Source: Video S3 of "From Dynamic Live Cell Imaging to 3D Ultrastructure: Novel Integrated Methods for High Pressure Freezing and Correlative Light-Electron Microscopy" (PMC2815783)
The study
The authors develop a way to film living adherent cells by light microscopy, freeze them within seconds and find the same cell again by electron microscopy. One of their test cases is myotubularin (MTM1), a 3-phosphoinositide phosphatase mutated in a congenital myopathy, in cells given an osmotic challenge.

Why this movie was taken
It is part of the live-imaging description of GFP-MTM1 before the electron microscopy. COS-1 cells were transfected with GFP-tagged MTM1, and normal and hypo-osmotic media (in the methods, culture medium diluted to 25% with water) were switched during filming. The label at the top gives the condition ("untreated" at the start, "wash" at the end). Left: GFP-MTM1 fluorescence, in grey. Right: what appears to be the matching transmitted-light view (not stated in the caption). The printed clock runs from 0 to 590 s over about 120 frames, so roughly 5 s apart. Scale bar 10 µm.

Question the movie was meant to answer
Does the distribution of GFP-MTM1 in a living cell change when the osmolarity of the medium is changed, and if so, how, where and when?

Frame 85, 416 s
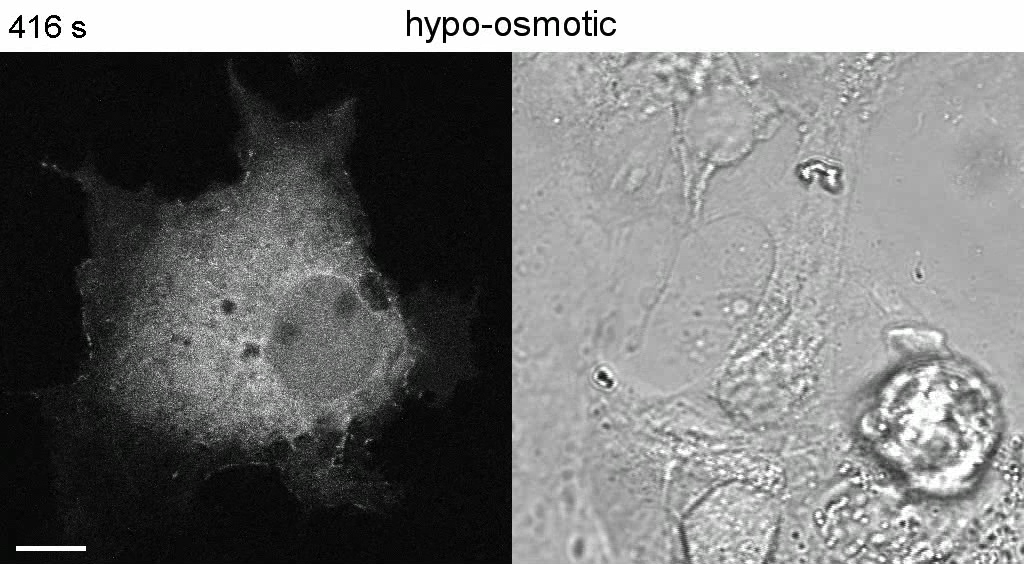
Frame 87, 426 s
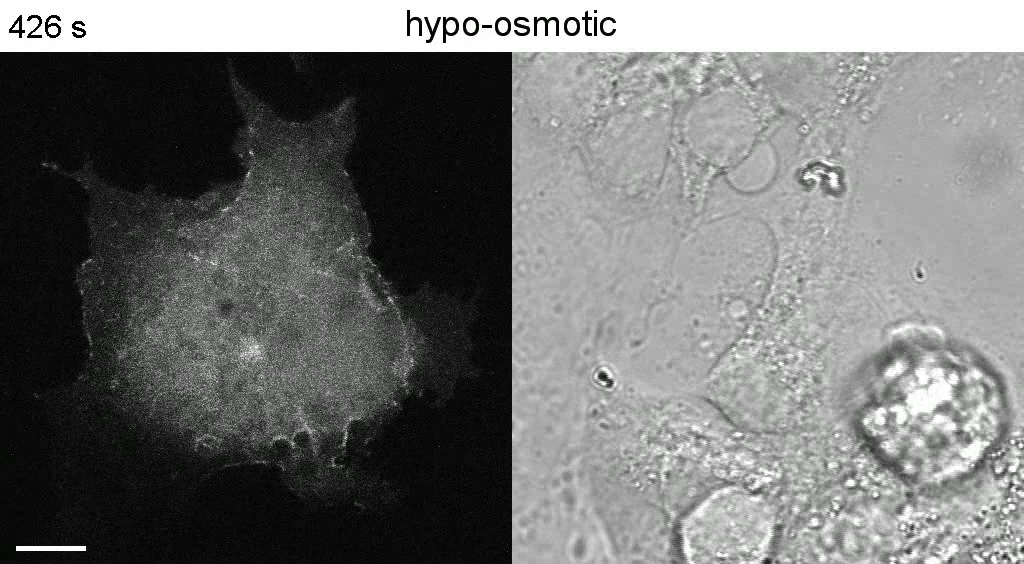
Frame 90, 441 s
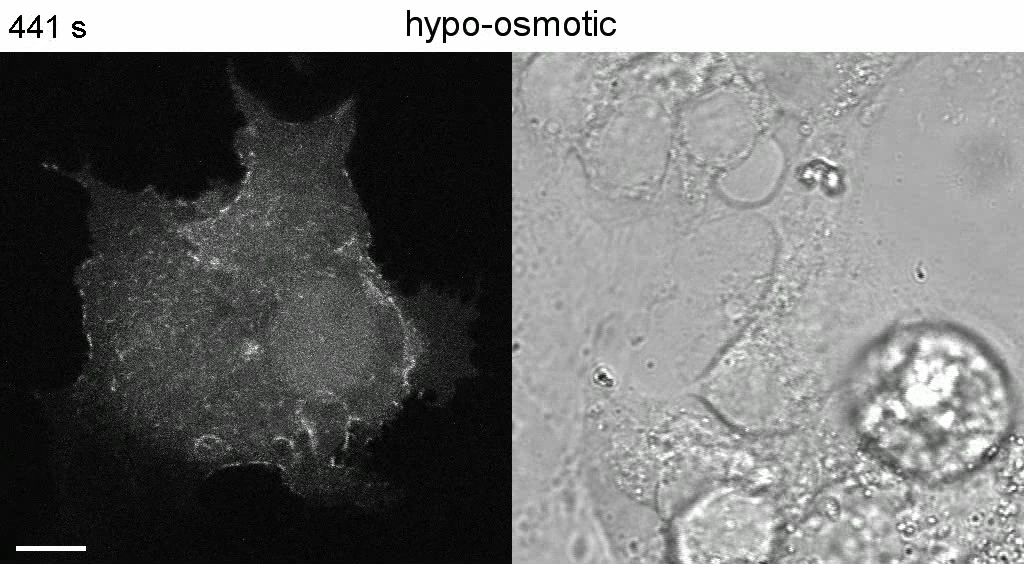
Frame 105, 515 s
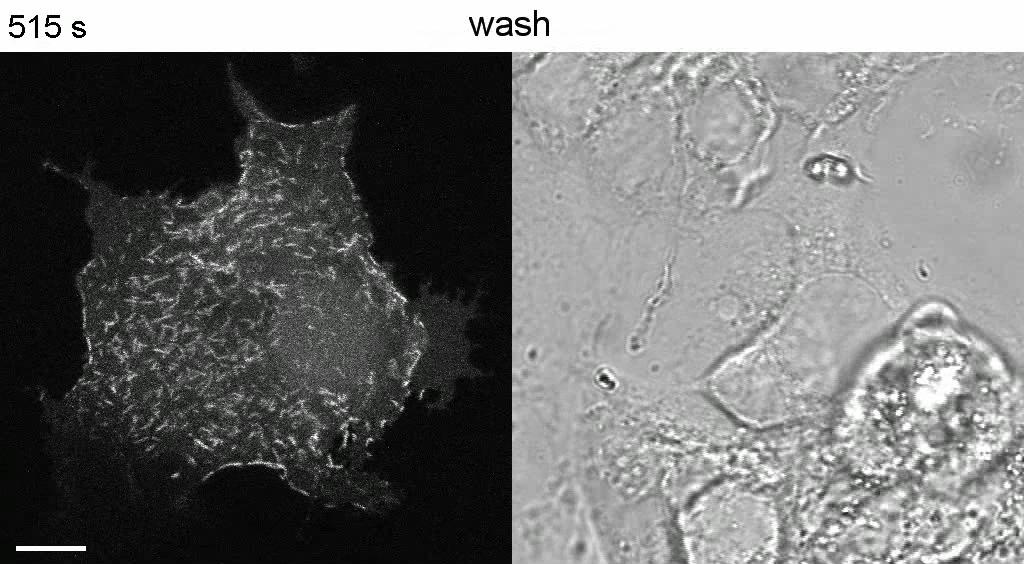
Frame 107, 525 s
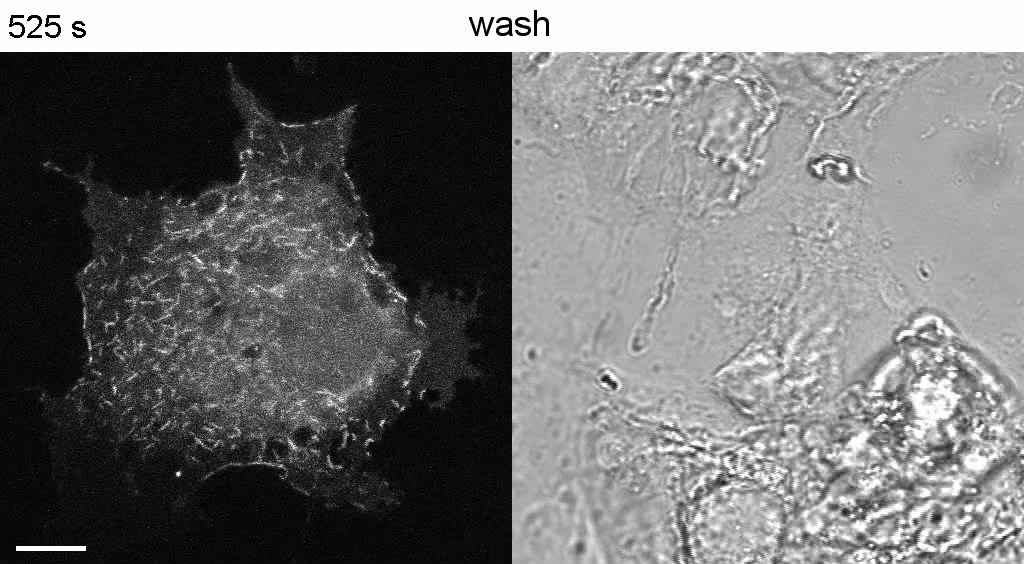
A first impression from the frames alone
The trapped nuclear pool acts as an internal control suggesting that dilution alone does not explain cytosolic dimming. Seen: as the third challenge proceeds, the cytosol between rods dims strongly while the nuclear signal falls only slightly, so the nucleus becomes the brighter compartment (about 1.5-fold at 471-505 s). Both are read in the same frames and share bleaching and detector settings. Inference: the nuclear pool cannot reach surface membranes, so its small drop estimates the loss from dilution and optics, and the extra cytosolic loss estimates the enzyme moved onto membrane. This partly answers a question my summary called unmeasurable. Caveats: the nucleus may swell less than the cytosol, and a lower plane may sample less cytosol thickness than nuclear thickness.

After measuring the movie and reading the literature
Nucleus keeps its GFP-MTM1 while cytosol dims
In one cell, during the one swelling episode in which the tagged enzyme was already inside the nucleus, the nucleus lost about a quarter of its glow while nearby cytosol lost about two thirds, but this does not prove that dilution is insufficient and does not measure enzyme moved onto membrane rods.

No soluble marker, z-stack or volume measurement exists for this cell, so dilution and recruitment cannot be cleanly separated. The one available test of the quantitative idea, timing, went against it.

The observation itself holds in 1 of 1 challenge with a GFP-filled nucleus, in one cell. The nucleus falls from 102 to 74 and perinuclear cytosol from 140 to 45, so the nucleus becomes 1.6-fold brighter. Challenges 1 and 2, with an empty nucleus, show no reversal. They also reveal a pedestal of about 28-30 units, so the true nuclear loss is nearer 38% than 'slight'. Signal returns to 1.04 after washing, so bleaching is minor. Not every cytosolic area obeys: 11-20% of tiles fall no more than the nucleus.

Is the pool trapped? With the leak that filled it in wash 2 (0.05 per s), it should have drained to 34; it stayed at 74. Resealing or nuclear binding are both possible; neither is tested.

The reversal argues against one common dilution factor and against simple blurring. It does not show that dilution is insufficient. The medium is a quarter strength, so raw cytosolic ratios of 0.33-0.37 are within reach of swelling if the nucleus swells less. That behaviour is reported (Finan, cited in PMC10850064). The focal plane also shifts, and a thickness effect is not excluded.

The extra cytosolic loss cannot be read as rod assembly. In 3 of 3 challenges more than half of the loss is complete while rods have gained 5% or less. In-plane rod gain never matches loss. In Video S4 cytosol falls nearly threefold with few rods.

Some recruitment is likely. A thin lamella brightens in 3 of 3 challenges, and immunogold sits at the plasma membrane. Yet lamella gain lags the cytosolic loss in 3 of 3, and cell-edge signal is mixed: up in one, down in one, dip and recovery in one. The fast early loss therefore fits dilution and optics at least as well as membrane binding. Estimates of extra loss range from 49 to 75% on pedestal and ROI alone.

The source paper shows needles, reversals and membrane location, with no nuclear comparison in the passages and figures examined; Fig. 2B stops at 310 s.

Conclusion: a real, unreported compartment difference in one cell; a plausible but imperfect internal control; 'dilution alone does not explain it' is only partly supported. Soluble markers in both compartments with z-stacks would settle it.

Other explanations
1. Unequal dilution explains most or all of the gap (about 35%). For: the medium is 25% strength, so an ideal osmometer reaches 0.25 and the raw 0.33-0.37 lies inside this bound; most loss precedes both rods and lamella gain in 3 of 3 challenges; nuclear swelling is reported to saturate in hypo-osmotic shock while cell volume does not (Finan's work as cited in PMC10850064). Against: lamella brightening in 3 of 3; corrected 0.16-0.19 would exceed the bound, but the pedestal is uncertain.
2. Shift of optical plane creates the reversal (about 10%). For: defocus. Against: challenges 1-2 show defocus without reversal, although with an empty nucleus they could not reverse by a thickness effect, so this is weak. A section holding less cytosol than nucleus is not excluded.
3. Cytosolic loss goes directly into rods, in balance: not supported. Timing fails in 3 of 3; in-plane rod gain equals 652k of 2305k, 915k of 2132k and 439k of 1902k units lost. Other surfaces are unsampled, so a whole-cell balance is untested.
4. Bleaching, saturation, duplicate frames: rejected for this comparison.
5. Nuclear efflux causes the nuclear fall: unlikely as sole cause, since signal returns to 1.04; re-entry could hide some.

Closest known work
Nearest opened: PMC10850064 (passages) measures nuclear and cytoplasmic volumes together; hyperosmotic shock leaves their ratio almost unchanged, and it cites Finan that hypo-osmotic nuclear swelling saturates while cell volume keeps rising. Same issue of dilution by compartment; different cells, no MTM1, no fluorescent-pool comparison. PMC2815783 (passages opened): the same movie, needles and reversibility, no nuclear comparison. PMC6839651 (passages opened): nuclear permeability barrier and trapped macromolecules in permeabilised cells. Abstract openings only: PMC9410708 (osmotic control of yeast nuclear size), PMC5428563 (PKC-alpha translocation to plasma membrane). Left as new: one cell, one challenge, in which a nuclear GFP-MTM1 pool is retained and the compartment contrast reverses. No such report was found in 10 searches of open abstracts.

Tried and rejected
Rod-mask artefact: three thresholds agree. Bleaching: nucleus returns to 1.04. Leak at wash-2 rate: predicts too low a nucleus for pedestals 0, 15, 28 and three start frames. Rod mass balance: does not close in one plane in any of 3 challenges. Nuclear swelling from outline: fits failed or too blurred. Nuclear-border focus gauge: noisy when contrast is low. Transmitted-light sharpness: confounded by cell shape. My earlier statement that the cell edge holds its signal while cytosol dims was too broad and is withdrawn: the edge result is mixed over 3 challenges and includes adjacent cytosol.

